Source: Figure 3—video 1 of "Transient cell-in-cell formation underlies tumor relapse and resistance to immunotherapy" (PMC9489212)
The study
The authors treat mouse melanoma and breast tumours with T-cell-based immunotherapies, examine the tumour cells that survive, and culture tumour cells with different immune cells to see how the tumour cells respond.

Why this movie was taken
It belongs to the experiments in which B16F10 mouse melanoma cells are incubated in vitro with immune cells. Here they are with gp100-reactive T cells, that is, mouse splenic CD8+ T cells given a T-cell receptor against the melanoma antigen gp100. It is a single panel, apparently transmitted light with a red-orange fluorescence overlay. The colours are not explained for this movie; the paper uses B16F10 lines with nuclei labelled by H2B-tdTomato (red) or H2B-GFP (green), so the red-orange signal is probably H2B-tdTomato. Whether the green tint is signal or background is unclear. No label says which objects are T cells. Frame interval, duration and scale are not given.

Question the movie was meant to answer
How do the melanoma cells behave, in shape, position and relation to each other, during incubation with tumour-reactive T cells?

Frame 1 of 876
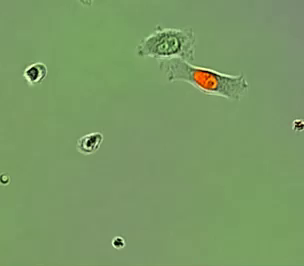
The culture pairs B16F10 melanoma cells with CD8+ T cells whose introduced receptor recognises a gp100 peptide on MHC class I. In such pairings generally, a crawling T cell that finds its antigen stops, forms a synapse and delivers perforin and granzymes, while secreting interferon-γ; the target may round, bleb and die, or survive. The experiment asks how melanoma cells change shape, position and contacts under this attack.

At the start, two large cells, almost certainly melanoma, are well spread and attached, with thin, ruffled margins that suggest active actin-driven protrusion. One is elongated, with broad protrusions at both ends, and its oval nucleus carries the probable H2B-tdTomato signal; the darker spots are probably nucleoli, where chromatin is sparse. This intact, uncondensed nucleus argues for a living interphase cell. Its neighbour lacks that label but has a similarly intact nucleus with prominent nucleoli. Their edges meet or slightly overlap, so they already touch, though each keeps its own outline.

The two smaller, compact, slightly polarised cells nearby are probably T cells, though no marker confirms this. The smallest, dark, round bodies could be resting lymphocytes, dying cells or fragments. None of these touches the melanoma pair, so no attack is visible yet.

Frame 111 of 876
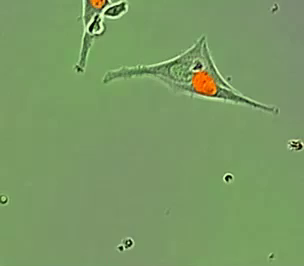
The two melanoma cells have drawn into one tight unit. Their overlap deepened until a single smooth contour with three tapering arms enclosed both nuclei, which now lie almost side by side. The concave edges between the arm tips suggest actomyosin tension spanning the pair. Close adhesion with overlap, early enwrapping of one cell by the other, or fusion could all look like this, since transmitted light no longer resolves a boundary between them. Both nuclei remain intact, the labelled one rounder than before, so neither cell shows signs of dying.

A probable T cell touched the unlabelled cell's margin partway through and then left, a contact too brief to show whether it recognised antigen. A small refractile body appeared on or in that cell around the same time and has stayed with it; it could be a fragment, a vacuole or engulfed debris.

A third melanoma cell, also nuclear-labelled, has extended into view. Two probable T cells cluster on it, the first lasting association here, which would fit antigen-dependent arrest, though killing is not evident.

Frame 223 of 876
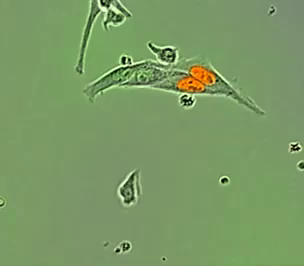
Both melanoma cells divide while joined, and the T cells around them do not stop it. The tdTomato-positive cell goes first: it rounds up and its nucleus condenses into a bar-shaped metaphase plate covering about half its former area (frame 159). One recorded image later (163) two compact chromatin masses lie apart, one inside a small refractile daughter. Both daughters flatten again and their nuclei regrow by 171–189. The partner, whose nucleus shows a faint signal that is probably H2B-GFP, rounds only afterwards (173–177) and splits into two halves joined at a narrow waist (181–185). The divisions are therefore close but sequential; whether they are coupled or coincide by chance cannot be told.

All four nuclei then lie within one compact spindle, and it is not visible whether abscission finished. Each label stays in its own nuclear pair, although mitosis in shared cytoplasm would let histones mix, so full fusion looks less likely than tight adhesion or partial enwrapping.

A round cell, probably a T cell, docked beside the tdTomato nucleus before mitosis and stayed throughout. It has not visibly killed its neighbour; its increasingly granular look may mean it is dying itself. A second, tailed probable T cell has just reached the opposite margin.

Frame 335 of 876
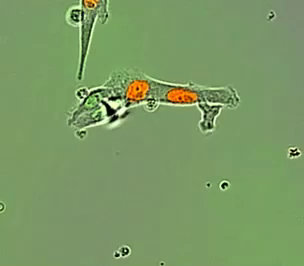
The melanoma pair stays alive under almost continuous T-cell attention, most of it on the H2B-GFP end. From about frame 249 a probable T cell is on or beside that end in nearly every recorded image, sometimes crawling over the cell as a tall refractile body (257, 267, 309), sometimes stretched from its tip (275, 297–327). Identity cannot be followed from image to image and two are present at 283, but this is more sustained engagement than passing scans. Contacts on the tdTomato end, at its tip early on and along its margins later, are briefer. All four nuclei remain intact, with no fragmentation, so prolonged contact has not led to visible killing.

Late in the interval the GFP-positive cell shortens and its two nuclei crowd together, while a refractile mass again lies over it. Because such a mass has alternated with a well-resolved T cell at the same end, it is probably a T cell riding out of focus on top, not the melanoma cell lifting off. The shortening may be contraction under tension or early injury.

The tdTomato-positive nuclei move apart and their end of the unit becomes broad and blunt, evidence of continued remodelling. Each nuclear pair keeps its own label, which further disfavours fusion. Nearby, a round probable T cell stays close to the third melanoma cell, whose nucleus also remains intact.

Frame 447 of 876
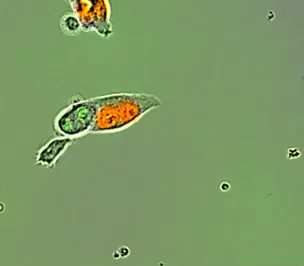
The melanoma pair now contracts into a compact teardrop, with the probable H2B-GFP cell drawn in as a smooth oval compartment pressed against the tdTomato-positive nuclei. The unit stays long and spread until about frame 407; then its long tdTomato tip pulls back and the nuclei crowd together by 425, leaving a line of small fragments where the tip had been, probably remnants of torn retraction fibres. That suggests actomyosin contraction with loss of substrate adhesion. At the end the GFP-positive pair has a sharp inner boundary and one outline appears to surround everything. This favours enwrapping, perhaps cell-in-cell engulfment, over fusion, though stacked cells could look similar in projection.

The nuclei show no obvious fragmentation; the tdTomato-positive pair probably overlaps. A probable T cell is at the GFP end or on top of the junction before and during the collapse, and by 447 it is stretched from that end. Contact therefore preceded contraction, but such contact had already lasted a long time without one, so the movie cannot show that T cells triggered it. The round granular cell docked since before the divisions comes off at 441, as the unit compacts.

The third melanoma cell has also lost its long process and become refractile, so retraction may be a shared response.

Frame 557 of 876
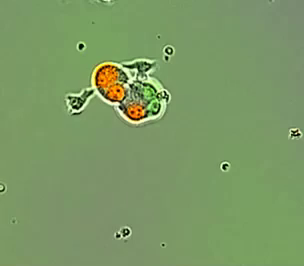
The melanoma pair loses most of its grip on the substrate, rounds into a tight, refractile ball, and then lengthens into two lobes as one of its tdTomato nuclei appears to divide again. Around frame 527 the tdTomato nucleus nearer the GFP pair shrinks to a narrow rod of about half its former area, and in the next image (531) two small separate nuclei take its place, one moving into each lobe, which then enlarge. This resembles the first tdTomato mitosis, with condensation followed by two small daughters, although a metaphase plate is less clear. The other tdTomato nucleus stays large and the GFP-positive pair stays at two. So rounding is not a terminal collapse; part of it may be mitotic rounding, although the loss of adhesion began well before.

While compact, the unit turns or rearranges internally: the GFP-positive nuclei switch sides between about 501 and 519, as expected when few adhesions remain.

More probable T cells engage as rounding completes, several contacting the ball with polarised bodies, narrow tips or thin lamellae. That fits antigen recognition but does not prove that they caused the rounding. All resolved nuclei remain intact with visible nucleoli at the end, so killing is still not evident.

The GFP compartment's sharp inner boundary fades soon after the interval begins, so its engulfment is less certain; tight clustering or partial fusion remains possible.

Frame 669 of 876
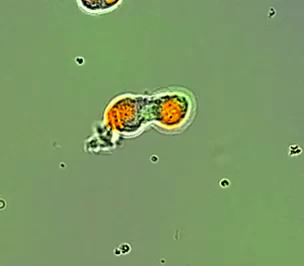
The melanoma cluster stays rounded but is far from static. Almost at once the large tdTomato nucleus is replaced by two smaller ones, making four, and a small round body carrying one of them pinches out on a narrow neck (frames 561–571) before being drawn back into the cluster by about 579. The total labelled area does not rise as the count does, so this nucleus has probably divided like its sister, although no metaphase plate was recorded and two stacked nuclei coming apart remains possible. The reabsorbed bud shows that newly rounded cells are held by the cluster and do not escape.

The nuclei then keep changing neighbours. The two H2B-GFP nuclei begin side by side at the margin and pass among the tdTomato nuclei; from 639 one bulges out in a rounded lobe while the other stays among them. The cluster ends as a dumbbell, with GFP signal in the waist and at the far end of one lobe. Rolling of a poorly attached cluster could produce much of the reshuffling, but separation of the GFP pair suggests internal rearrangement too. That is compatible with tightly packed, cell-in-cell or partly fused cells. The waist resembles a cleavage furrow, possibly delayed separation after the tdTomato divisions, or active remodelling.

Probable T cells repeatedly dock by narrow tips and leave, and a granular clump, perhaps T cells or debris, now clings to one lobe. The third melanoma cell, also rounded, receives similar visits. No nucleus clearly fragments.

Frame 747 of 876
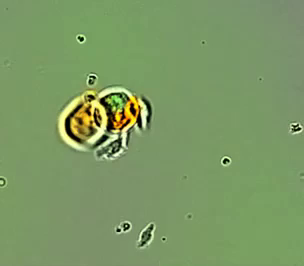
The melanoma cluster pinches into two rounded, lobed bodies that stay joined by a thin, granular bridge, so the earlier waist now looks like true constriction. The H2B signals are shared out evenly: each body carries tdTomato signal, apparently two nuclei, plus one H2B-GFP nucleus. A contractile actomyosin ring could do this, as in late cytokinesis of a multinucleate or cell-in-cell unit, but no mitotic chromosomes were seen, so two tight clusters pulling apart remain possible.

In one body, a ring surrounds the GFP nucleus while tdTomato chromatin is pressed into a marginal crescent. That again favours one cell lying inside another over full fusion. The other body then swings around it and goes out of focus, probably lifted off the substrate, and ends partly overlapping it.

Probable T cells, up to five at once, dock by narrow tips, yet neither body visibly bursts or fragments.

A correction: the granular clump was probably clustered T cells, since two elongated cells soon resolved there.

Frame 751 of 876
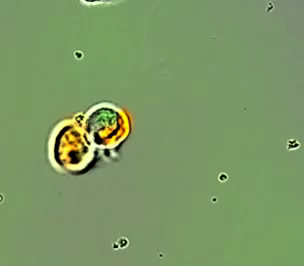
The two melanoma bodies survive as separate but touching units while most of their T-cell contacts disappear from view. The probable T cell at the outer edge of the body with clear H2B-GFP signal is gone, as is the free polarised one farther away. A small round body stays at the junction, and the blurred material below it may be the other T cell, now out of focus.

Each recorded image is held for about four frames, so this is one sampling step. T cells elsewhere in the movie arrive and leave within such a step, so ordinary crawling and defocus explain the change without any disturbance of the culture. It is poor evidence that the T cells disengaged after killing or losing antigen.

The bodies overlap less and both keep smooth, intact outlines, so loss of a T-cell contact does not make them spread again at once. In one, the GFP nucleus still sits in a round compartment with tdTomato chromatin curved around it, again fitting cell-in-cell packing. The other shows mainly tdTomato; its GFP nucleus, if present, is not resolved. Neither shows clear blebbing or lysis.

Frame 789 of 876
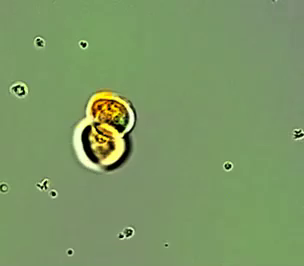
The two melanoma bodies survive another round of T-cell visits, pivoting around their shared contact without separating. Elongated probable T cells are back at the next recorded image and dock by narrow tips on both bodies. Two are attached at frame 767, then both have gone a few images later, leaving only a small granular body at the junction, and that too is no longer clear at the end. This turnover fits scanning or brief engagement better than stable synapses.

One body swings from the lower side of its partner to directly below it, then back across the side, almost stacking on it at 771, to sit above and beside it by 773–781, and finally returns below. Such wide swings are expected for rounded cells with little substrate adhesion and a persistent attachment to each other. They finish overlapping. The third melanoma cell, rounded at the edge of the field, has left view because the field shifted, so its fate is unknown.

H2B-GFP and tdTomato remain in adjacent regions of one body, and the other shows faint GFP, which supports sharing of both nuclear types. Neither visibly lyses; the final dark contours probably reflect focus.

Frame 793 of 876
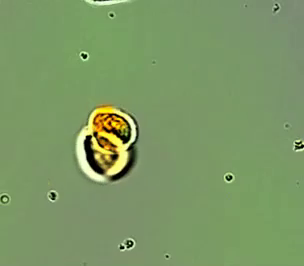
The two melanoma bodies stay attached and settle slightly further over each other, so their lens-shaped overlap widens a little while both keep smooth, intact outlines. Allowing for the shift of the whole field, their centres have drawn only slightly closer. Rounded cells held together more firmly than they are held to the dish would settle this way, although active pulling at the contact is possible. The tdTomato and weaker GFP signals remain side by side in the same body, with no visible fragmentation or lysis.

No T cell is docked. Several small bodies nearby have disappeared or moved while other debris kept its arrangement, so they were either motile or loosely held. Field shifts of this kind accompany most recorded images and do not point to handling. Since none of these bodies was docked before, their loss says nothing about T-cell disengagement. The refractile margin of another large cell enters view, possibly the third melanoma cell, but too little shows to judge its state.

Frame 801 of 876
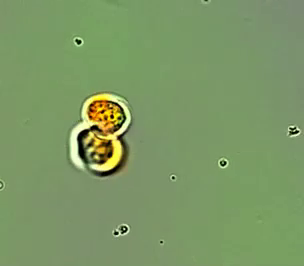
The two melanoma bodies slide back off each other without letting go, so their lens-shaped overlap shrinks to a narrow contact. Measured against nearby debris, the more blurred body does most of the moving, while its partner nearly stays put. This looks like rocking of a loosely attached cell around an adhesive contact, or around the remaining bridge, although active contraction there could contribute.

Both bodies stay smooth and rounded, with no blebs or lysis. In the sharper one, tdTomato still fills one side and GFP the opposite side. Many small dark spots now stand out across it; they could be melanosomes, vacuoles or nucleoli. The fluorescent chromatin has not gathered into the bright, dense beads expected of apoptotic fragmentation. The other body's interior is also clearer, probably because it has tilted or come nearer focus.

No T cell is docked, so this movement needs no current T-cell contact.

A correction: the wider overlap I read as settling was temporary.

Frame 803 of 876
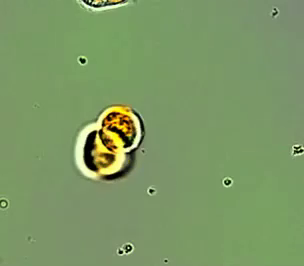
The two melanoma bodies slide back over each other, widening the lens-shaped overlap that had nearly closed two frames ago. Relative to debris that shifted with the field, both bodies move by similar amounts, the more blurred one swinging up against its partner while the sharper one shifts sideways. Repeated opening and closing without separation fits rounded, loosely anchored cells rocking on a durable adhesion or remaining bridge. The blurred body probably sits partly out of the focal plane, so bright and dark bands at the overlap are largely refraction, not new membranes.

The sharper body keeps broad tdTomato signal with a small GFP-positive region at its margin, and neither body visibly blebs or lyses. No T cell is docked, though one small body has come closer by independent motion or drift. A larger, granular cell entering view also carries probable tdTomato signal and could be the third melanoma cell.

A correction: the discrete dark spots have given way to a coarser mottled pattern, so they were probably partly focus-dependent and are weak evidence for specific organelles.

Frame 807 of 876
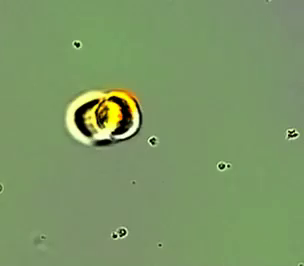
The two melanoma bodies pivot around their contact again and press into a broader overlap, without separating. Relative to debris that shifted with the field, the more blurred body swings from below its partner to beside it, while the sharper one moves much less. The change comes as one jump after an unchanged image, so its path and speed are unknown. A durable adhesion or remaining bridge between poorly anchored cells would explain it, perhaps helped by cortical contraction or fluid movement.

The tdTomato signal now lies mainly along the sharper body's outer margin and near the overlap, and the GFP patch is no longer resolved. Tilting could rearrange the signal this way. Its glow spills past the edge, more likely from defocus or movement between exposures than from chromatin leakage, because both outlines stay smooth and unblebbed.

A small granular body now lies beside the pair without clear contact. If it is the one seen farther away before, it crawled or drifted closer; its identity as a T cell is uncertain. The third melanoma cell leaves view with the field shift.

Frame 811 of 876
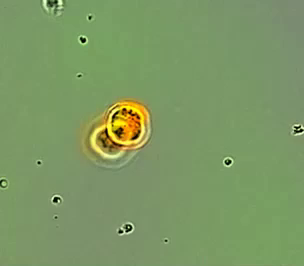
The two melanoma bodies pivot again without separating. After an unchanged image, the more blurred body swings in one jump from beside its partner to below it. Measured against debris that kept its arrangement, the sharper body also moves, about half as far. This is again what poorly anchored cells on a durable adhesion or remaining bridge would do, and fluid movement could supply the force.

With the sharper body now better focused, its tdTomato chromatin again fills one side and a probable H2B-GFP region the other. The two nuclear types therefore remain packed together yet distinct, which still favours cell-in-cell packing or close clustering over mixed nuclei. A faint tdTomato glow at the blurred body's outer edge suggests it keeps its own labelled chromatin. Both outlines stay smooth, with no blebs or lysis.

The small granular body beside the pair is gone and others have appeared elsewhere, so they crawl or drift; none is docked. A larger granular cell enters view without obvious tdTomato, so it may not be the third melanoma cell.

A correction: the GFP patch's disappearance was temporary, probably due to tilt or focus.

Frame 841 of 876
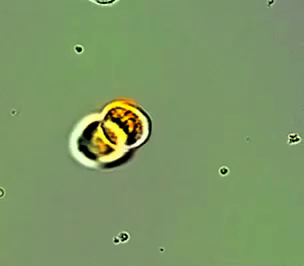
The two melanoma bodies survive as a joined pair, and the more blurred one keeps swinging around its partner. It rises from below to beside it, dips, rises again and finally settles below with a broad overlap. In the sharper body, tdTomato chromatin turns toward the upper pole early on and largely stays there, with H2B-GFP signal opposite whenever it is resolved. That body therefore seems better anchored, while its partner rocks on a durable adhesion or remaining bridge.

When the swinging body comes nearer focus, tdTomato signal occupies its interior and a nucleolus-like ring briefly appears. This supports it keeping its own chromatin, though some signal at the overlap may come from its partner. The strong final dark and bright bands are probably refraction where the bodies stack, so they cannot be read as condensation or death. Neither body clearly blebs or bursts.

A tapered, granular cell, possibly a T cell, passes nearby without docking. No lasting T-cell contact is seen, so the rocking does not require one.

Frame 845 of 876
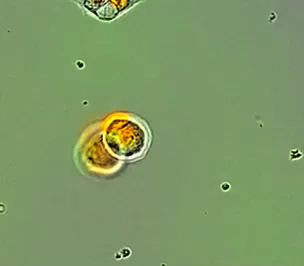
The two melanoma bodies stay joined and intact, with little real movement: allowing for the field shift, they pivot slightly and their overlap narrows. The strong bands across them vanish in one step as focus changes, supporting the earlier reading of refraction rather than condensation or death.

In the sharper body, tdTomato chromatin fills the upper side and centre, while a probable H2B-GFP patch lies toward the partner. The two labels are adjacent and still distinguishable, which fits packed but separate nuclei, though overlap in projection remains possible. The blurred body shows broad tdTomato signal inside a smooth outline, without blebs or bursting.

The field shift brings in more of another large cell or cluster. It sits where the third melanoma cell has been relative to fixed debris since at least the rounding phase, so it is probably that cell. Its pointed, taut margin suggests some attachment under tension, and rounded compartments beside tdTomato signal could be packed cells or large vacuoles. Small bodies change position nearby, yet no T cell is clearly docked on the pair.

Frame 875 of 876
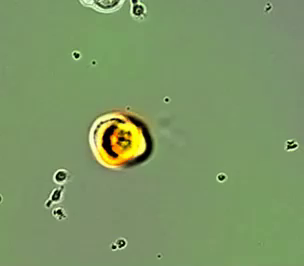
The two melanoma bodies end the recording alive as far as can be judged, still joined and now almost completely stacked. The blurred body swings from one side of its partner, underneath it in the field, to the other side, while the sharper body moves much less, again fitting a poorly anchored cell rocking on a durable contact.

Midway, a round, granular compartment with probable H2B-GFP signal stands out inside the sharper body, with tdTomato chromatin curved around it. This strengthens cell-in-cell packing over mixed nuclei, although projection of the partner could contribute. The thick dark crescents at the end probably come from refraction through stacked cells, so they do not show condensation. Neither outline blebs or bursts.

A tapered probable T cell passes and three small cells gather nearby, one tailed, but none docks on the pair. The other large cell's visible edge is now smoothly rounded, suggesting retraction, with a probable T cell beside it.

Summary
Two B16F10 melanoma cells, one with probable H2B-tdTomato and one with probable H2B-GFP, joined, divided and stayed together among tumour-reactive T cells. At frame 1 they were spread and barely touching; by 111 they shared one smooth outline. The tdTomato cell then went through a visible mitosis (metaphase plate at 159, two daughters at 163) and the GFP cell divided just after (173–185), giving four nuclei. From about 249 a probable T cell was on or beside the GFP end almost continuously. The spread unit contracted between 407 and 425, with the GFP nuclei in an oval compartment by 447, and rounded into a ball by about 501. The tdTomato nuclei then rose from two to four (527–531 and 557–563), probably by a second round of division, while the GFP nuclei stayed at two. A small tdTomato body pinched out and was drawn back (561–579). Between 683 and 691 the unit pinched into two bodies, each apparently with two tdTomato nuclei and one GFP nucleus. These stayed attached to 875, rocking and finally stacking. T cells crowded the unit most near 681, about five at once. No nuclear fragmentation, blebbing or lysis was clear, though late defocus limits that judgement.

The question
The movie answers the question partly. The melanoma cells changed from separate, spread cells to a joined unit that kept cycling, then to a teardrop with an apparent inner compartment (447), a rounded cluster and two attached bodies. Distinct nuclear labels kept through mitosis and within one outline (447, 733–751) favour cell-in-cell packing over full fusion, but without a membrane marker stacking remains possible here. A companion membrane-labelled B16 movie does show a nucleus inside a round, fully bounded compartment within a larger cell. Survival fits other work, in which more than 90% of single T-cell contacts with antigen-bearing B16F10 cells were not lethal (PMC8410835). Dividing at least once, and probably twice, shows the cells were viable well into the incubation; later survival means only no visible death. In a companion movie made after T-cell washing, a rounded two-label B16 unit spreads again into many flat cells, so this state can be reversible. The movie does not show that T cells caused any of this: joining began with little T-cell contact, T cells are unlabelled, no control is shown, and this is essentially one unit. Each recorded image is held for about four frames, so the late jumps are single sampling steps.

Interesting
1. The tightly joined cells divided one just after the other (159, then 177–185), and later only the tdTomato nuclei appear to have divided again. The first pair could reflect coordinated cycles or coincidence; the later difference could mean that an enclosed GFP cell stops cycling. Confidence: high for the first divisions, moderate for the second round, low for any coupling or arrest. Cell-cycle reporters and cytoplasmic dye exchange across many pairs would test it.

2. The unit split into two bodies that apparently each received both nuclear types (683–691). This could be late separation after the tdTomato divisions with a GFP cell or nucleus carried in each half, or two clusters pulling apart. Confidence: moderate for the sharing, low for the mechanism. Differently coloured membrane markers, a myosin II reporter and confocal time-lapse, with blebbistatin or a ROCK inhibitor, would distinguish them.

3. The unit contracted after long T-cell contact at one end, then stayed rounded even when no T cell was docked, and the third melanoma cell also retracted (by 447). Loss of attachment is a known trigger for cell-in-cell invasion by entosis, which uses Rho/ROCK contractility (PMC12524069), so rounding could promote packing. Contact damage, secreted factors such as interferon-γ, mitotic rounding or culture conditions could start it. Confidence: high for rounding, low for cause. Conditioned medium, interferon-γ blockade, antigen-irrelevant T cells, a viability dye and washout would test this and its reversibility.

